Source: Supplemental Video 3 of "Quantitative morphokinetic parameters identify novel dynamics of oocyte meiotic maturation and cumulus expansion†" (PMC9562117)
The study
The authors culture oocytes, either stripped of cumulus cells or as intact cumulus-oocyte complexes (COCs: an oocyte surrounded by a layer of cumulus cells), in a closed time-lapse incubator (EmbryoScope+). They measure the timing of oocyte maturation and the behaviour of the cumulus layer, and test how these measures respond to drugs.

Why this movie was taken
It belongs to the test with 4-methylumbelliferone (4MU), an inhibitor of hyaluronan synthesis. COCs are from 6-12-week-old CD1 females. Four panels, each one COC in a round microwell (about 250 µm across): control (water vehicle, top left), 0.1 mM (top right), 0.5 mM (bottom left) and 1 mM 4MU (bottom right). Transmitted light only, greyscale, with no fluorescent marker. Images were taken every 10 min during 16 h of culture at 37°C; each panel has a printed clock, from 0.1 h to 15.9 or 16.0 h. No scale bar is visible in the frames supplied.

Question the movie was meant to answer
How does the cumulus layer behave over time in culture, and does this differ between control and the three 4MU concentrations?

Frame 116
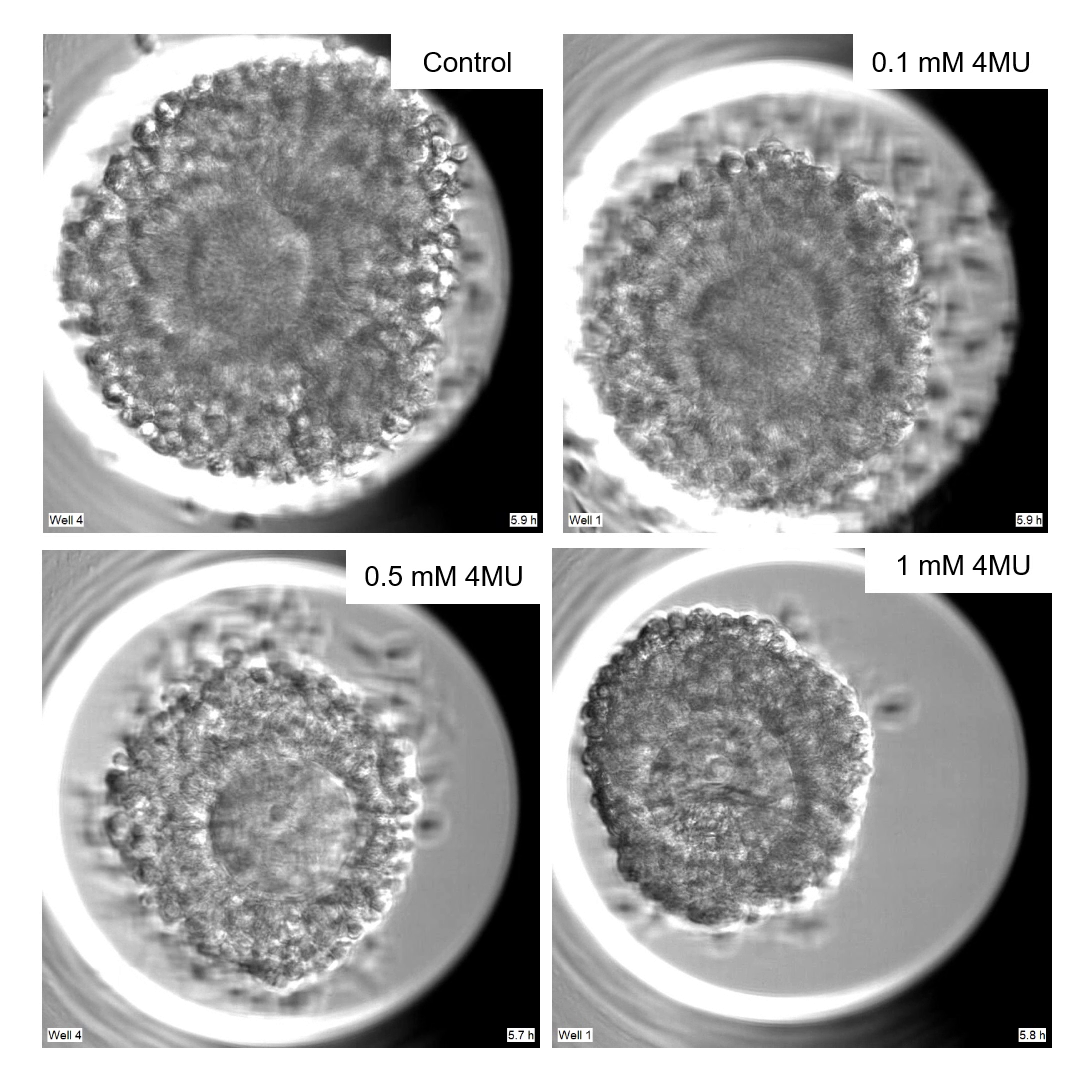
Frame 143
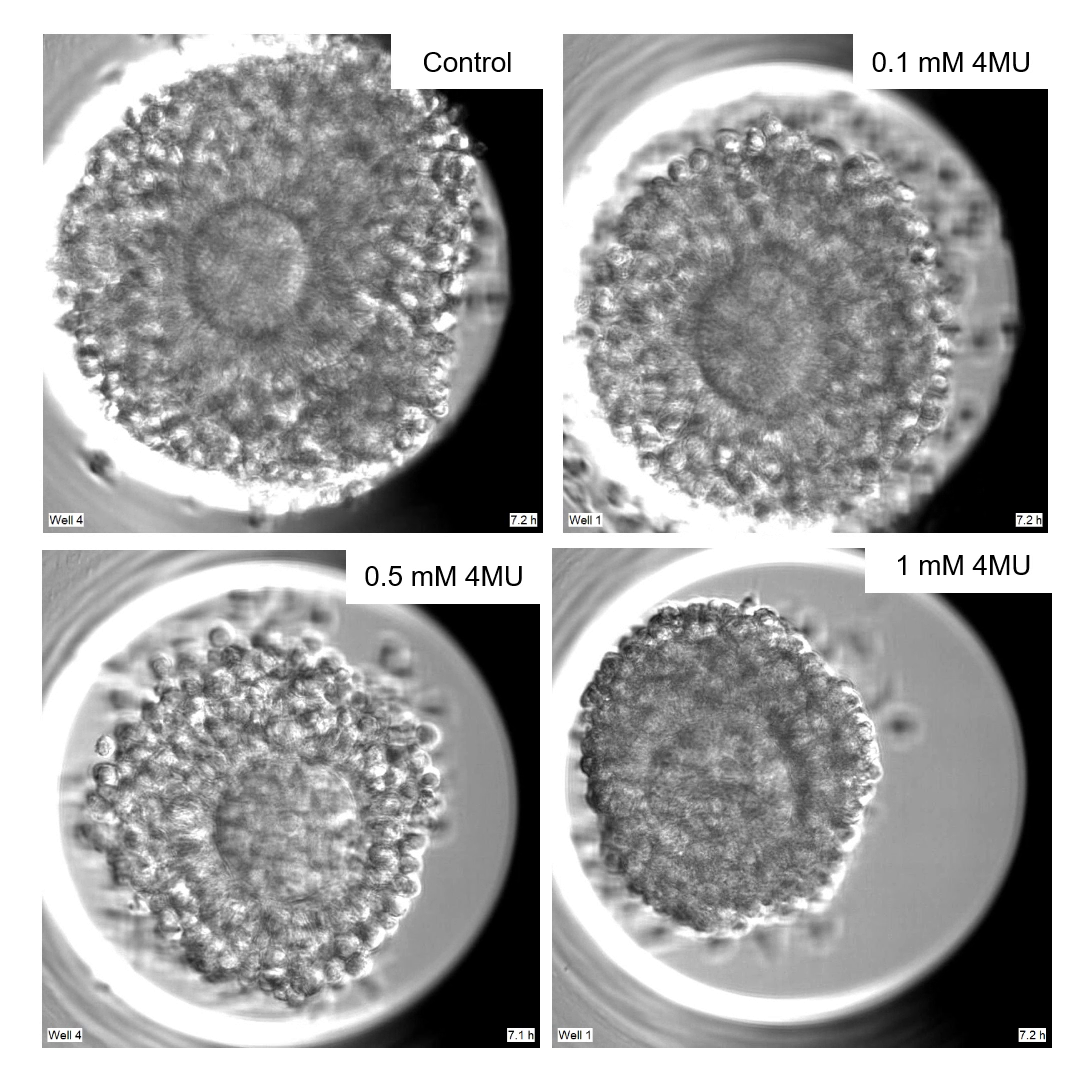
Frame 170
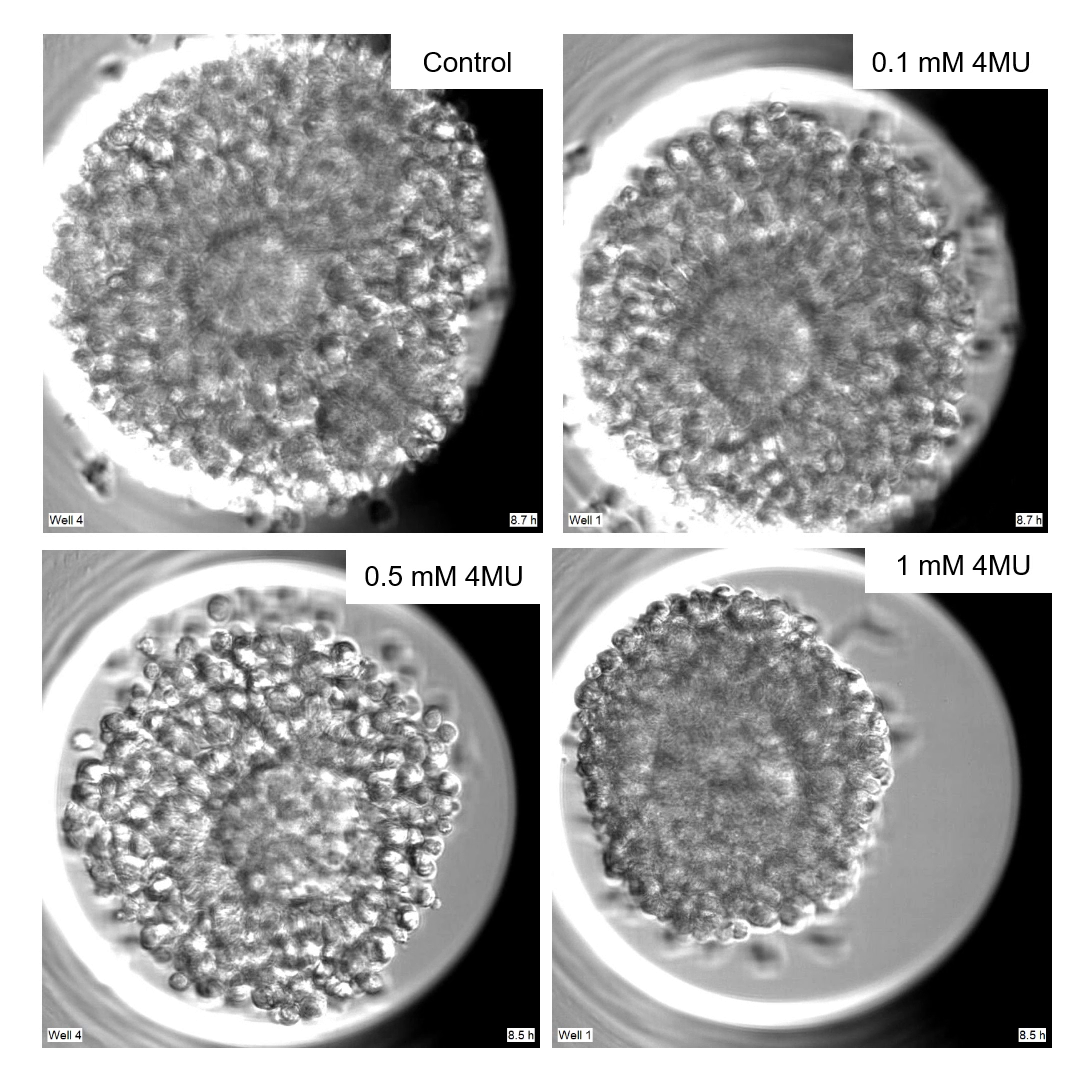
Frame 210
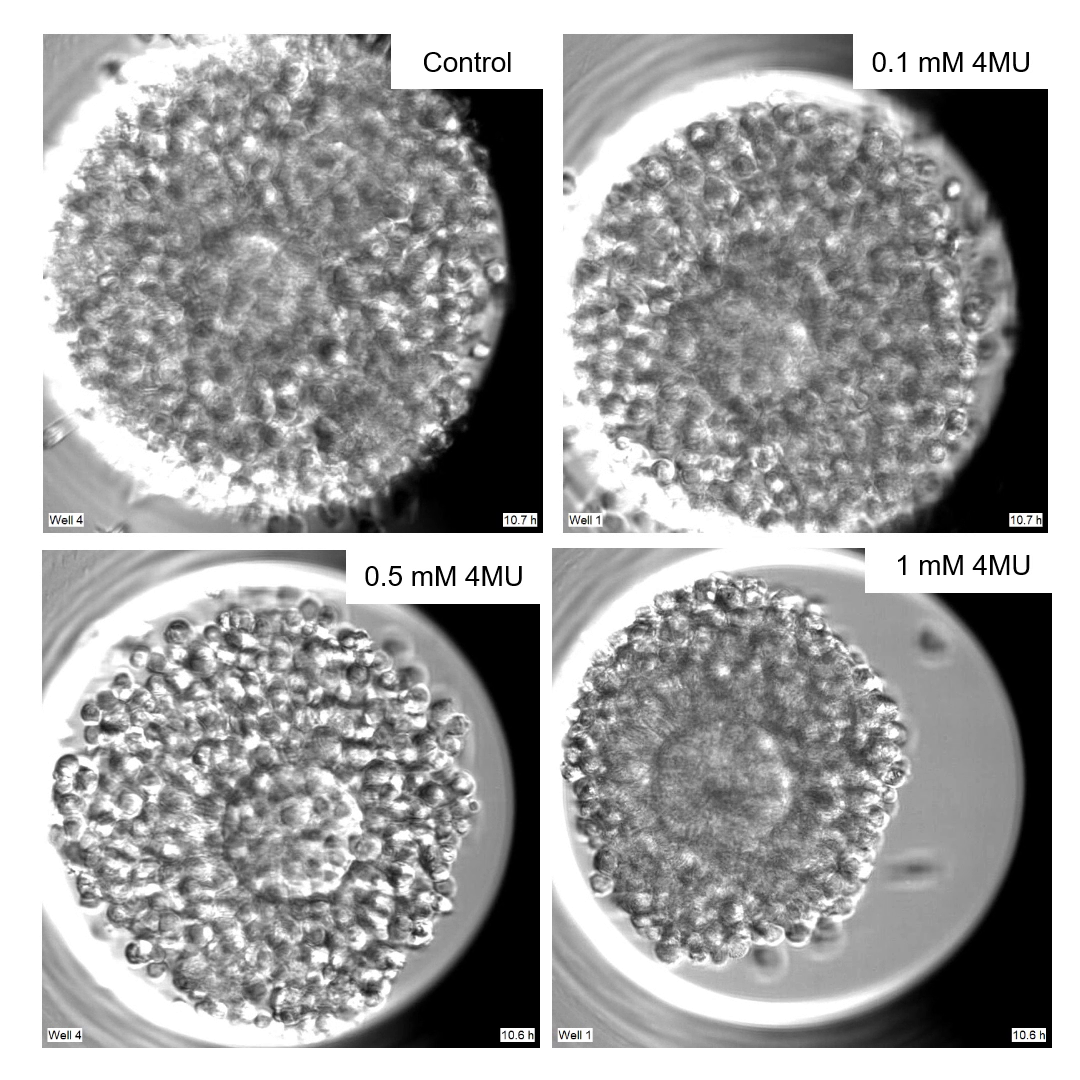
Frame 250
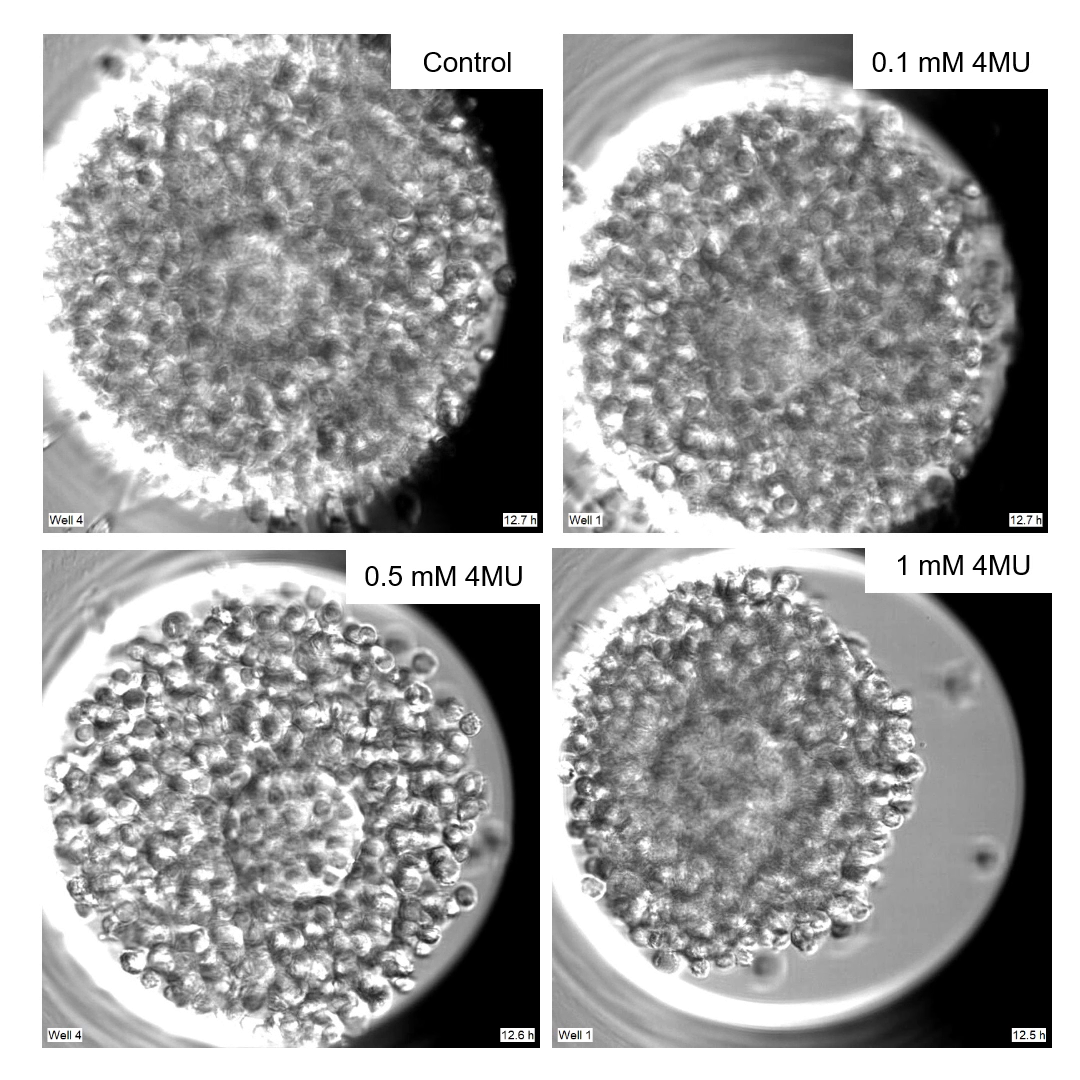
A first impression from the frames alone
The highest dose delays expansion by hours, yet expansion then starts. Seen: the 1 mM mass stays compact to about 7 h, becomes cobbled along its rim from 7 to 8.7 h, and widens clearly by 10.7 h with separated rim cells and a radial inner grain. It then stops with open floor still beside it. Inference: residual hyaluronan may build to a threshold, 4MU may be metabolised or depleted, or adhesion may be lost late by another route. The early stop could mean that the synthesis programme closes before the complex catches up. The delay is large compared with the untreated range quoted in the notes, but this is one complex.

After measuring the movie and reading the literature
Highest 4MU dose delays cumulus expansion
In the one complex filmed at the highest dose of a hyaluronan-synthesis blocker, the cell layer around a mouse egg spreads very little for about seven hours and then clearly expands; the source paper already plots this average curve, and the early stop that was also reported is not there.

Untested first: nothing in the movies measures hyaluronan or drug over time, so the mechanism is inference, and 1 mM 4MU is seen in one complex only.

When cumulus cells make hyaluronan, the compact layer around the oocyte swells and its cells separate. The first reader noted that the 1 mM 4MU complex stays compact for hours, then expands, then stops early.

The long lag and the late start are real in that complex. Among 94 unique time points, the free rim advanced at 0.000, 0.029, 0.068 and 0.038 µm/min in successive 4-h windows, on an approximate scale. The fitted change is at 6.75 h for 1 mM and 4.5 h for 0.5 mM. Control and 0.1 mM are expanding in the first hours, as is the untreated complex of Video 1. The lag is not complete: 16 of 21 rays creep outward by more than 2 µm between 2.5 and 6 h.

The early stop is not there. Between 11.8 and 14 h the rim moves at 0.036 to 0.055 µm/min in 9 of 9 settings, and 15 of 21 rays advance. It slows after 14 h, when only 9 of 21 rays advance and the speed depends on threshold. About 46 µm of floor is still free. The rim-before-interior order is visible by eye but weak in the texture measurement.

The source paper already plots the result. Figure 4E gives the 1 mM group about 0.01, 0.04 and 0.07 µm/min at 4, 8 and 12 h, close to this complex. Supplementary Figure S6B shows velocity low to 6 h and stepping up at 7 h. The authors describe a dose-dependent fall in rate and propose that partial inhibition leaves some hyaluronan and some expansion. They do not put the lag into words.

Slow accumulation under a partial block is the best explanation (about 60%). Against it, mean hyaluronan at 1 mM was not significantly above the starting level. A general slowing by 4MU is a serious rival, because the drug acts directly on denuded oocytes. Recovery through drug loss is less likely, as medium was equilibrated under oil before loading, but it was not assayed. The nearest other paper opened reports delayed expansion with reduced hyaluronan in old mice (PMC10652338). What is left as new is small: the 12-16 h course of one complex. I score it low: a correct main observation, already plotted, with one wrong detail.

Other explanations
1. General slowing of maturation by 4MU rather than HA shortage alone. For: in denuded oocytes 4MU delays GVBD and polar body extrusion at 0.5 mM and leaves all oocytes at GV at 1 mM; in COCs 2% extrude a polar body at 1 mM. Against: expansion still starts at 1 mM although nearly all oocytes stay arrested, so the two are not tied. 20%, overlapping the main reading.
2. Drug loss or metabolism restores synthesis near 7 h. For: 4MU is glucuronidated, and the glucuronide (1 mM, 24 h) did not lower HA in fibroblasts. Against: medium sat under oil 9-24 h before loading, so loss to oil should largely precede time zero; a few complexes are unlikely to clear 1 mM (inference). Not assayed. 10%.
3. Late loss of adhesion or cell damage without matrix. For: low end-point HA, and free cells lie outside the mass. Against: the layer widens while its cells stay joined in one mass; no overt toxicity reported, but for oocytes only. 8%.
4. Artefact of focus, drift or repeated frames. Against: repeats removed, the wall holds at 306-314 px after 2 h, and the main rise survives 9 of 9 settings. 2%.

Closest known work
PMC9562117 (source, opened): same experiment and same curve; only the naming of the lag and the 12-16 h course of this one complex are left. PMC10652338 (opened): COCs from old mice have reduced HA and reach peak expansion velocity later (9-12 h against 5-8 h), called a delayed morphokinetic profile; same kind of effect, different cause, milder. PMC7326567 (opened): 1 mM 4MU for 24 h cuts fibroblast HA synthesis by about 87%, so some synthesis remains; other cells, no expansion. PMC10239409 (not opened, listing only): same assay, expansion not affected by age. No other open paper on 4MU in COCs was found.

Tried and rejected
Early stop at 11.8 h: rejected in 9 of 9 settings. Complete lag: narrowed, because 16 of 21 rays creep out by more than 2 µm from 2.5 to 6 h. 'Near-usual late speed', in my first draft: narrowed, since it matches the control only as the control slows. Control and 0.1 mM fronts as numbers: rejected, blurred cells caught. Rim-first order: weak. Some rays catch floating cells or the far wall in the overlay; medians limit but do not remove this. 0.5 mM late plateau (0.006 µm/min) is not compared with 1 mM, because the rim is then near the wall and detection stops short of it. Replication in Videos 1 and 2: no 4MU.

